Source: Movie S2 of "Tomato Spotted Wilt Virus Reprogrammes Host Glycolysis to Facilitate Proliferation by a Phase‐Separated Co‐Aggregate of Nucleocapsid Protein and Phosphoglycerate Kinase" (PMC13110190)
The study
The authors ask how the viral nucleocapsid protein (N) and the Nicotiana benthamiana enzyme phosphoglycerate kinase (NbPGK) relate to each other in the plant, and whether this matters for the virus. They use Agrobacterium to express tagged proteins in leaves.

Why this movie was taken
It belongs to the basic description of the N–NbPGK signal in living leaf cells. Wild-type N carries one half of YFP and NbPGK the other half (bimolecular fluorescence complementation, BiFC); fluorescence, shown in green, appears where the two halves come together. The authors call the discrete fluorescent bodies inclusion bodies. Confocal time-lapse of a leaf, 48 h after infiltration; single panel, no drug treatment mentioned. The printed clock runs from 0 to about 5 min 30 s over 178 frames (about 1.9 s apart if evenly spaced). Scale bar 20 µm.

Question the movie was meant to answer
How do the fluorescent inclusion bodies behave over several minutes in living leaf cells, in position, shape, size and number?

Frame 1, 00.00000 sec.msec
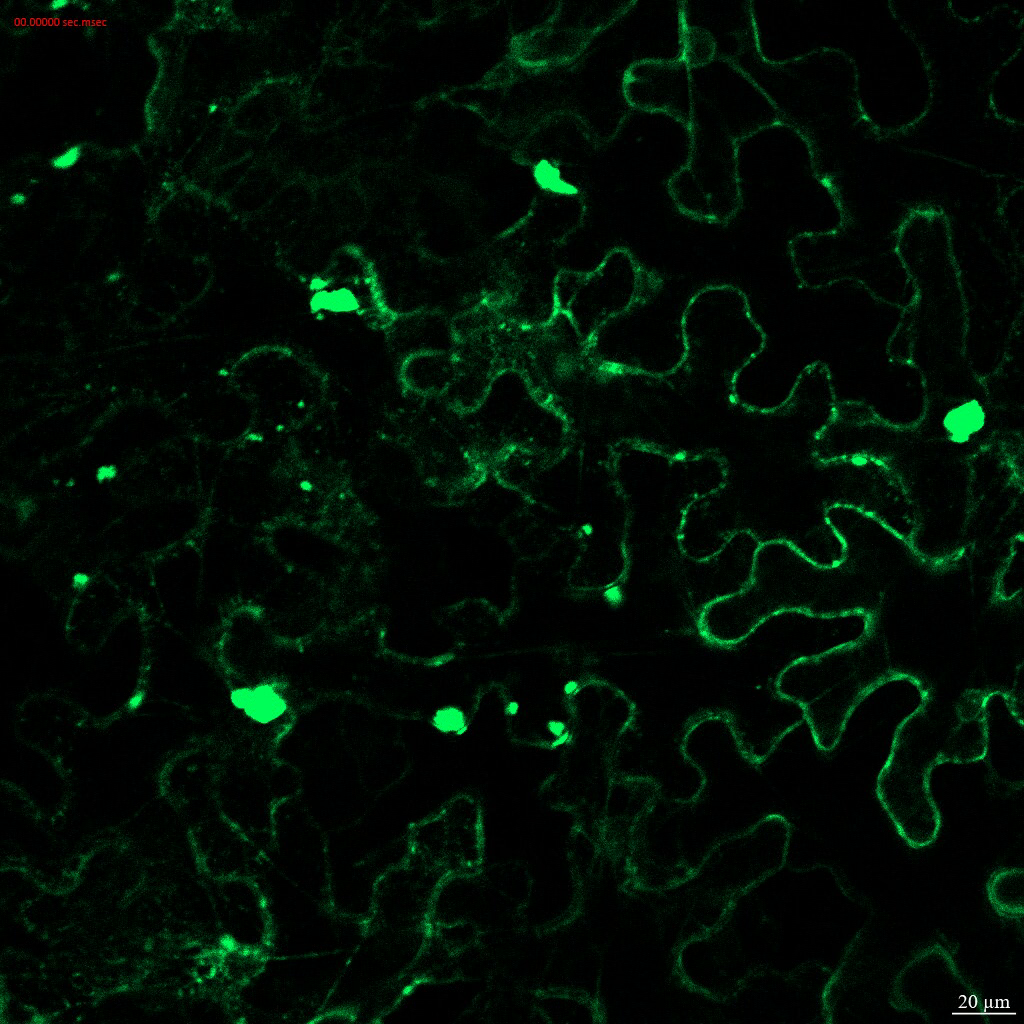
These are epidermal pavement cells of a tobacco leaf, interlocked by lobed walls. In such cells a large vacuole presses the cytoplasm into a thin layer under the wall, crossed by fine strands, and actin–myosin streaming normally carries organelles along it. TSWV N coats viral RNA and self-associates, while PGK is an ATP-producing glycolytic enzyme. Here each carries half of YFP, so signal marks where N and NbPGK have come close enough for the halves to join. Because reconstituted YFP is usually near-irreversible, the movie follows complexes already formed rather than binding and release.

At 48 h the complexes occupy two states. A dilute pool traces the cortical cytoplasm and some strands, leaving the vacuoles dark. A concentrated pool forms inclusion bodies, from puncta of a micron or two along the cell margins to a few masses roughly 10–17 µm across. Several large masses are irregular or lobed, with smaller bodies beside them, perhaps from clustering or incomplete fusion; their saturated signal hides internal structure. Cells differ in brightness, probably reflecting uneven transient expression and focal depth.

One frame cannot show movement. The next minutes will test whether bodies travel, deform, merge or split, and whether size affects mobility.

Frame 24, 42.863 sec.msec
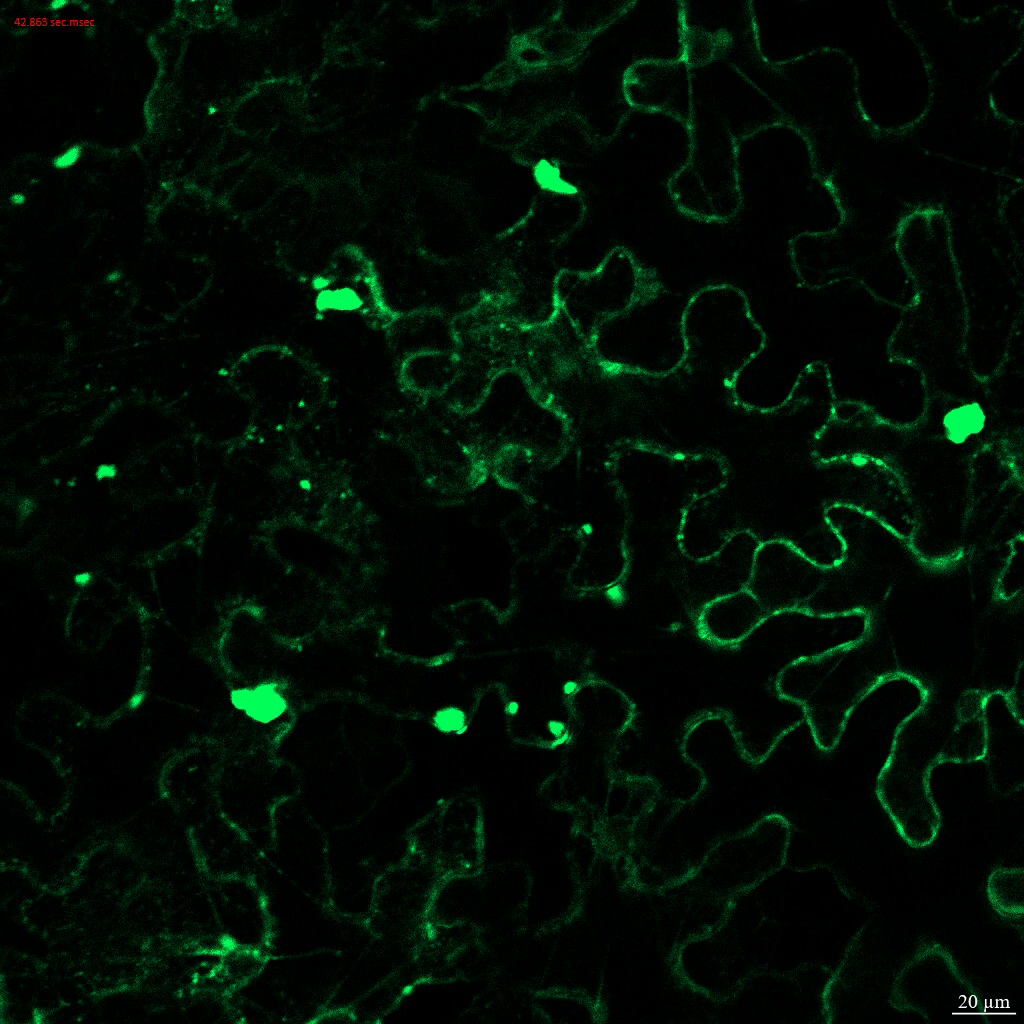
Over 43 s the cytoplasm keeps rearranging while the inclusion bodies mostly hold their places, so these cells are alive and the bodies' stillness is not simply arrested cytoplasm. The large masses keep their number and lobed outlines. The one with a small companion shifts by only about 1 µm, and the two remain separate. Several bodies of a few micrometres along the margins are just as static, so size alone does not set mobility.

Movement shows in the dilute pool and the finest puncta. A strand now bridges the neck of one brightly labelled lobe, and the strand network near the bottom-left cluster has reshaped. Low in the field, one punctum travels about 12 µm along a cell margin, covering nearly half of that in a few seconds at close to 1 µm/s and then slowing to a creep. Such stop-and-go motion fits intermittent actomyosin transport. In other work, TSWV N bodies travel along actin and ER. Here, stationary bodies may be tethered or wedged between vacuole and wall. Fusion is not seen yet.

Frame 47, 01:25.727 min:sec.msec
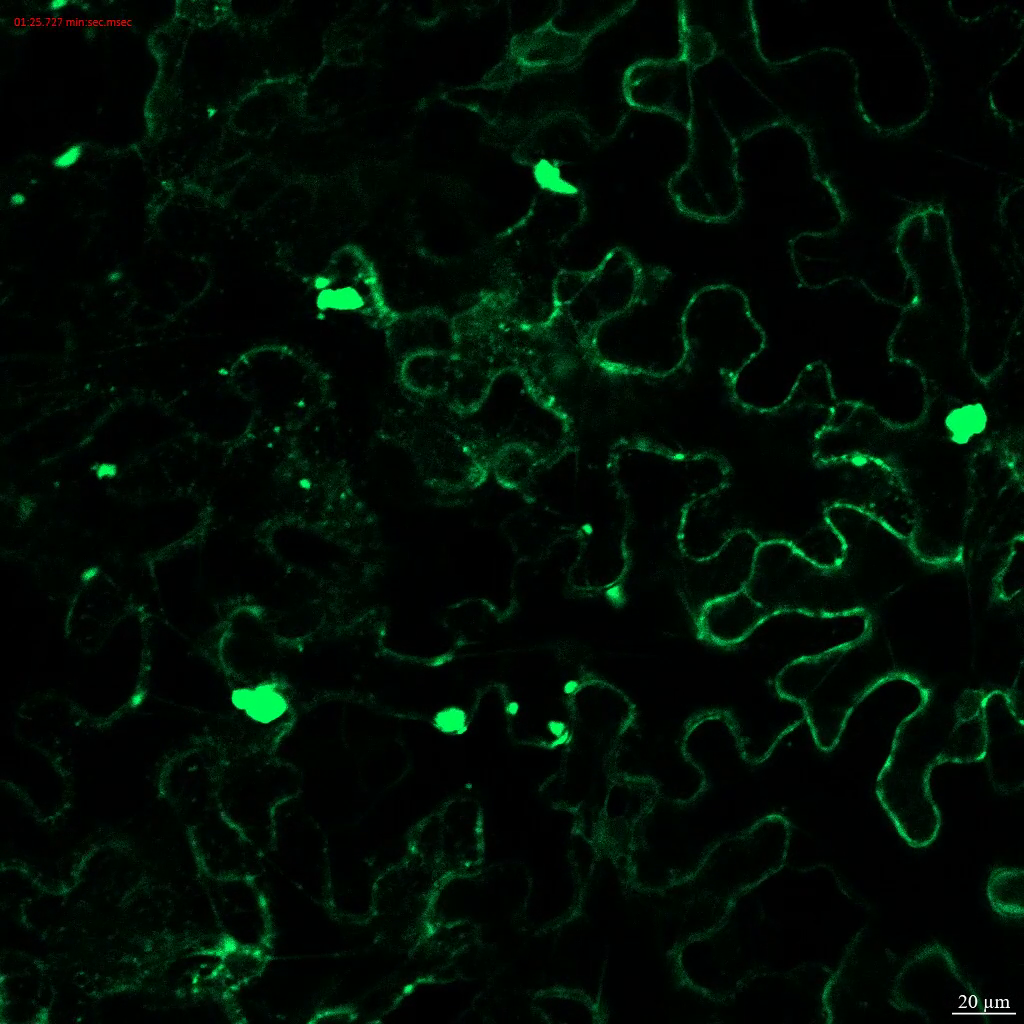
The large inclusion bodies stay in place while the thin cytoplasm around them keeps flowing, so after nearly a minute and a half the contrast between the two pools holds. The big masses keep their number, shift by about a micron at most, and change outline only slightly. The companion lies close beside its mass but a dimmer gap still parts them, so their persistence as two bodies says nothing yet about how readily they would coalesce on contact.

Smaller bodies are less uniform. The punctum low in the field, after pausing on its cell margin for nearly a minute, darts off at over 1 µm/s, a speed in the range of organelles carried by myosin in this species (0.6–1.5 µm/s, PMC4591342). One body of a few micrometres at the left cell margin creeps about 3 µm while its profile narrows, probably because it is turning or leaving the optical section. On a lobe wall right of centre, a bright punctum gives way to several fainter ones, perhaps a loose cluster coming apart.

Cytoplasmic patches shrink or vanish nearby, and a mesh of strands low in the field opens a gap, consistent with continued actomyosin streaming.

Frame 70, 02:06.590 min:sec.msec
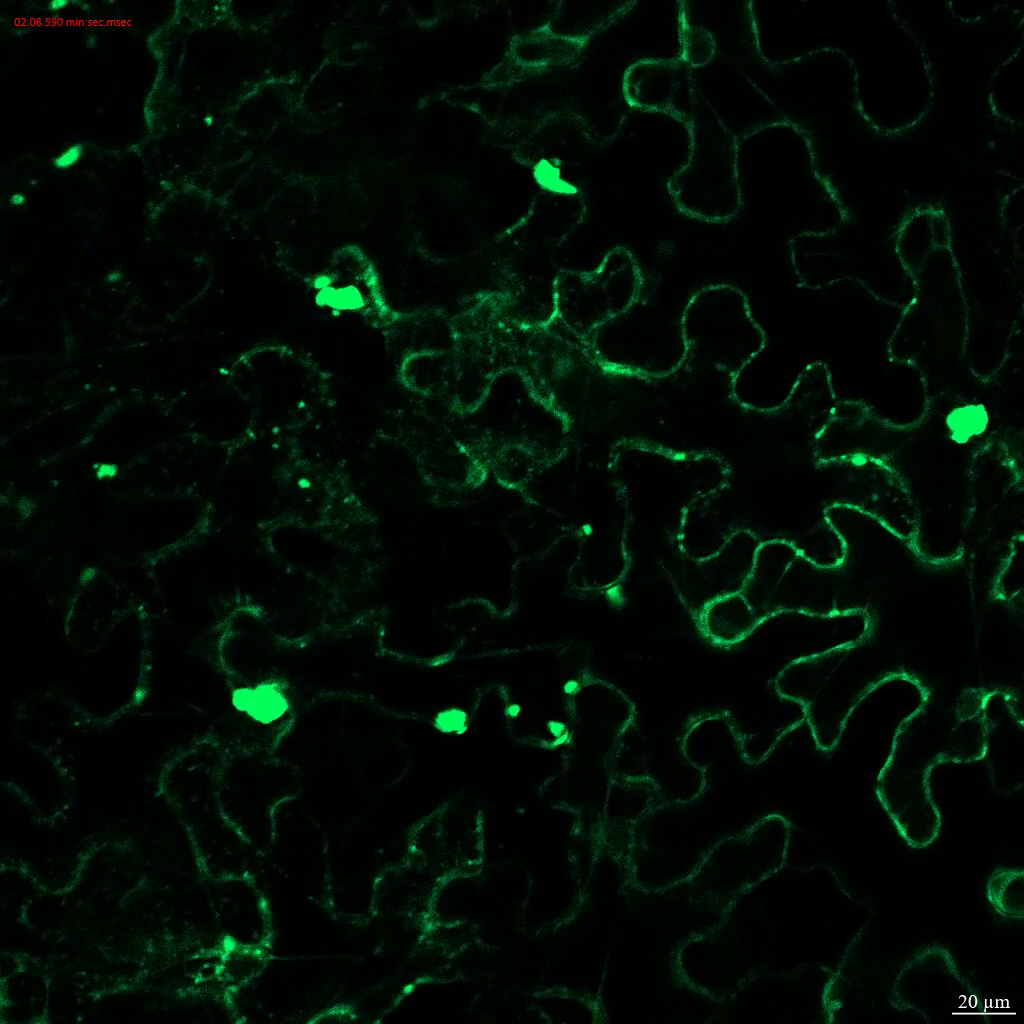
The inclusion body with a companion begins to join it: the gap between them closes and by 02:07 the two touch through a neck about 2 µm wide, both keeping rounded outlines. A faint satellite on the far side of the same mass slides about 4 µm along its edge, so the mass or the cytoplasm around it is turning. The other large masses stay within about a micron of their places.

The cytoplasm keeps rebuilding its strands. The bridge across the neck of the brightly labelled lobe fades and then a bridge appears there again, a fine strand runs beside that lobe, and the gap in the mesh low in the field is lost. Actomyosin probably drives this remodelling, though strands can also slip out of focus.

Small bodies change most. The fast punctum low in the field continues at about 1 µm/s, leaves its margin and then slows and dims. A punctum in the upper left shifts about 3 µm. The body at the left margin is now dimmer and blurred, probably tilted or drifting out of the focal plane; dispersal is less likely, because reconstituted YFP is stable.

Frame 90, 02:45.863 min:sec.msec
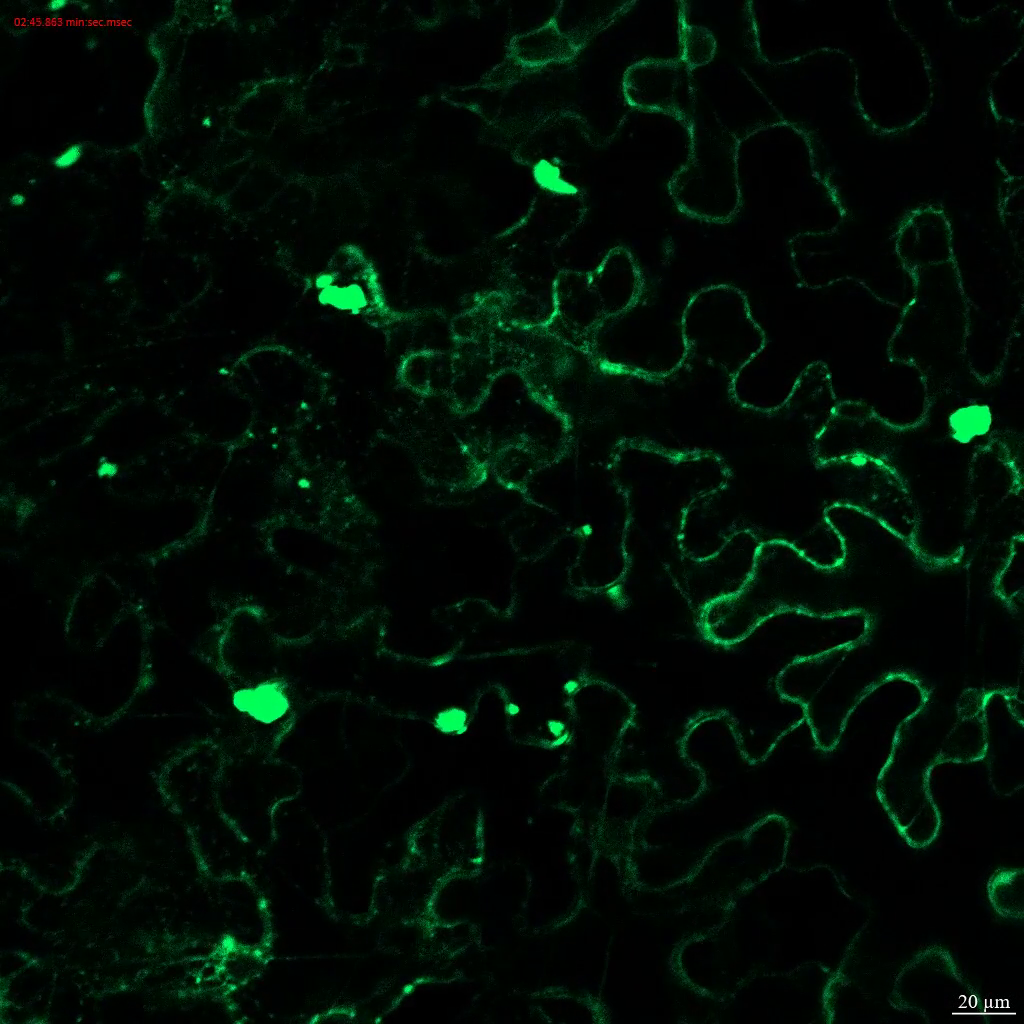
The companion and its mass are now one connected body: the neck between them widens to about 2.5–3.5 µm and is as bright as the bodies it links, while a notch still marks the junction. The joined body does not round up within 40 s, so if this is fusion it is slow, as for viscous or gel-like material; overlap in depth is the alternative. The faint satellite slides about 6 µm further along the mass and now adjoins its other end. The remaining large masses shift by only about a micron.

The cytoplasm continues to move its strands. The bridge across the neck of the brightly labelled lobe thins, detaches and is gone within about 20 s. In a pavement-cell lobe at the upper right, an arched strand near the tip sweeps down the lobe until it spans it crosswise, so here a strand is repositioned rather than replaced. Another strand now cuts off the tip of a lobe at the lower right. Such changes within tens of seconds fit actomyosin-driven remodelling.

The body at the left margin is no longer visible, while the thin cytoplasm there remains. It has probably moved out of the optical section, so its loss is weak evidence for disassembly. The bottom-left cluster has also loosened into a finer mesh.

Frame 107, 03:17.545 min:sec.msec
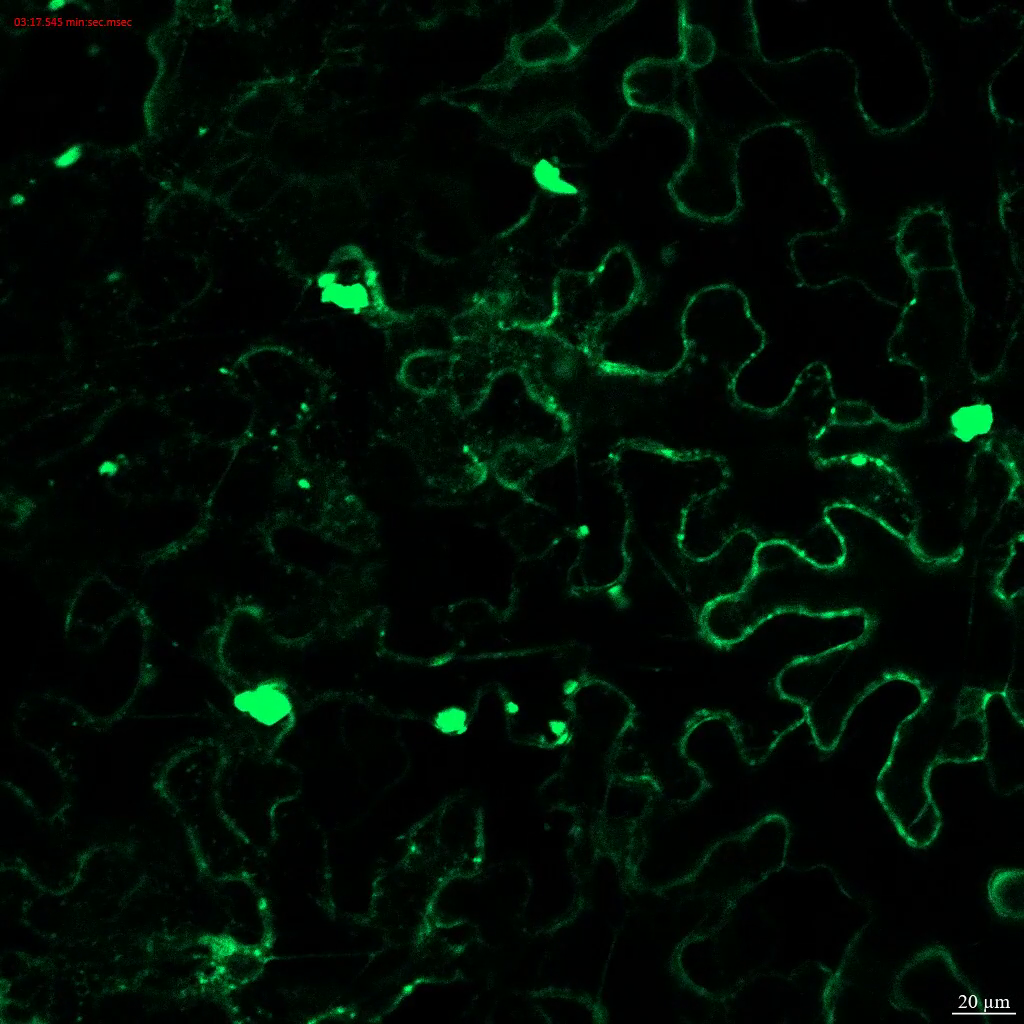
Small inclusion bodies gather while the large ones barely move. On the wall beside the mass with the companion, a bright spot and the fainter puncta next to it have drawn together into one body about 6 µm long, probably packed by flow along that wall. The companion itself stays joined to its mass through a broad neck, with a notch still marking the junction, so slow or arrested coalescence remains possible and quick liquid-like rounding does not occur. The big masses shift by about a micron or less.

A punctum in the upper left creeps about 3 µm in the direction it was already taking, while the fine puncta strung along the wall beside the elongated body right of centre keep their row.

Strand turnover is uneven. The crosswise strand in the upper right lobe and the one near the tip of the lower right lobe both persist, so some strands outlast half a minute. In the bottom-left cluster, cytoplasm regathers into a denser clump, reversing its earlier loosening. That suggests reversible redistribution by streaming rather than assembly of a new inclusion body, though focal shift could contribute.

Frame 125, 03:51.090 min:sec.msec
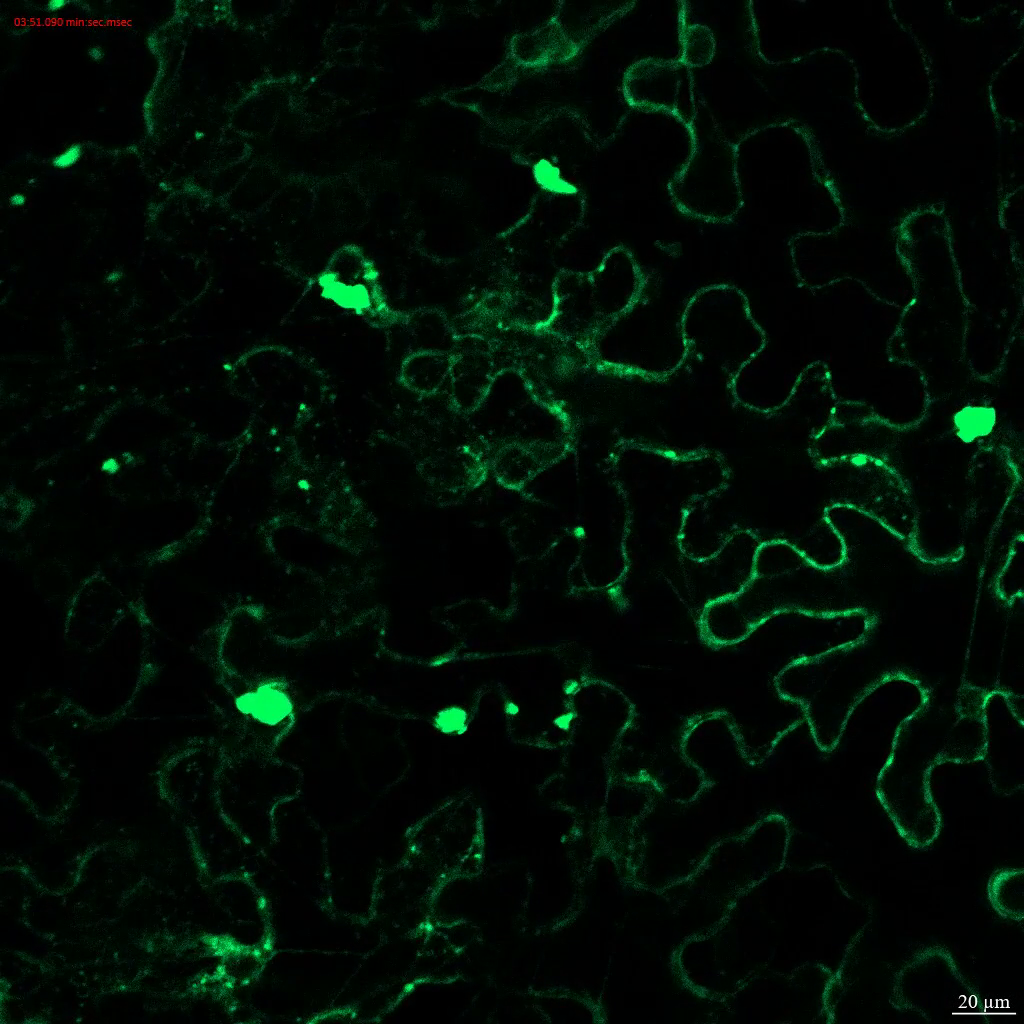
Two small inclusion bodies change form, showing that bodies of this size can be remodelled within seconds. In the row below centre, a rounded body lay against a bright crescent in the cell corner. From about 03:21 to 03:31 the crescent thins and vanishes while a knob appears on the opposite side, leaving a compact wedge whose centre lies about 3 µm from the rounded body's earlier one. The crescent's material has probably slid past or joined the body, though a turning body could look similar. On the wall beside the mass with the companion, the 6 µm body bends and constricts at about 03:36–03:41 into a larger and a smaller lobe that stay linked.

The companion's notch fills further and the pair now reads as one lobed body. The other large masses move by no more than about a micron.

Strands turn over again. The bridge across the neck of the brightly labelled lobe returns and persists, the crosswise strand in the upper right lobe disappears, two long strands become clearer below the large right-hand mass, and lower in the field strands radiate from a small bright node. This fits actomyosin remodelling, although some strands may only be changing focus.

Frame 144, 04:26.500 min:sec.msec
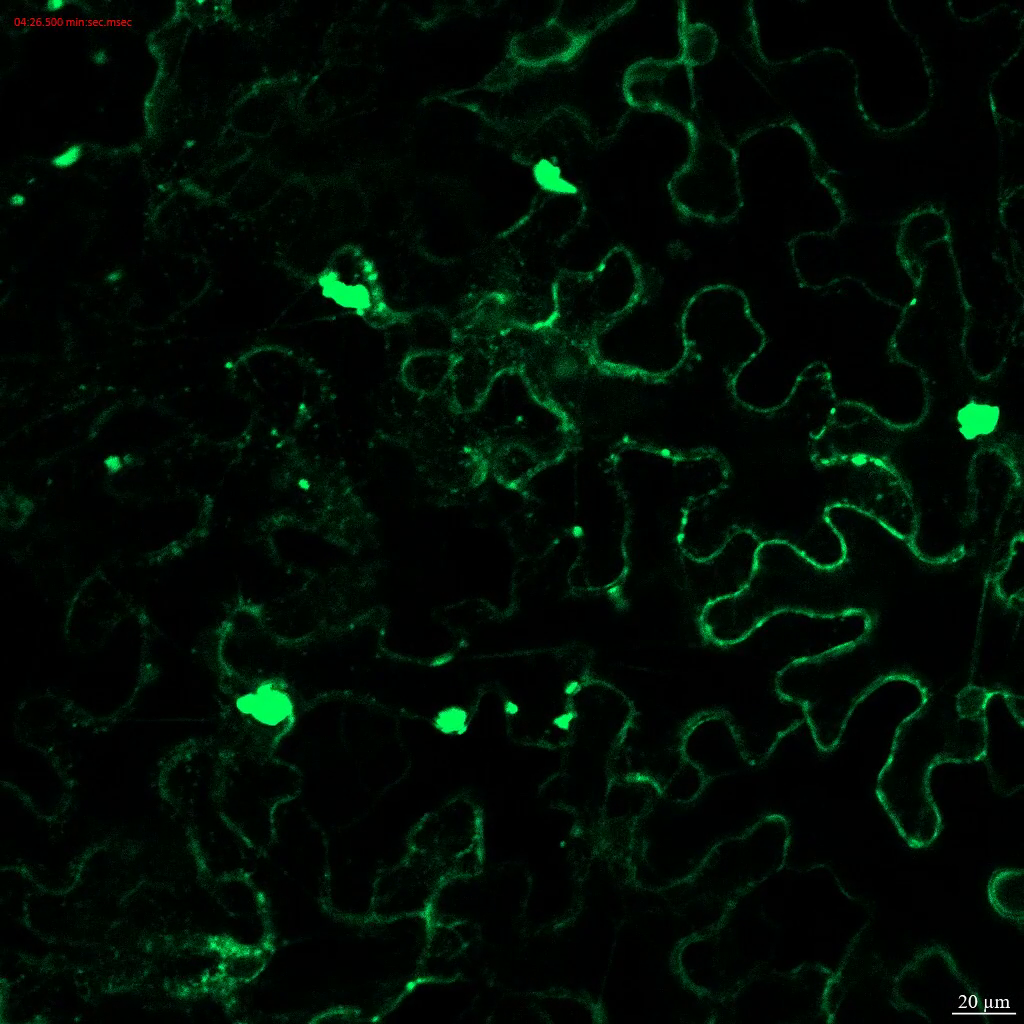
A small inclusion body draws back together and then starts to divide. On the wall beside the mass with the companion, the two linked lobes first regather into one compact body by about 04:08; it then stretches along the wall and a dark cleft cuts across it by 04:27. Its total signal changes little, so material is being redistributed more than lost. Cytoplasmic flow along the wall may be pulling it apart.

The large masses keep their number. The left-hand mass is reshaping at its edge: a cleft opens beneath an upper lobe, leaving a short prong, while its sectioned area holds steady. The right-hand mass drifts only about 1–1.5 µm and changes outline slightly, as if nudged or turned. The compact wedge in the row below centre keeps its form.

The cytoplasm keeps remodelling. The bridge across the neck of the brightly labelled lobe is lost again within about 20 s, while a crosswise strand reappears in the upper right lobe. The paired strands below the right-hand mass give way to one. Low in the field, the node with radiating strands becomes a thicker cytoplasmic trunk running toward a bright punctum, probably as actomyosin flow gathers cytoplasm into a main channel.

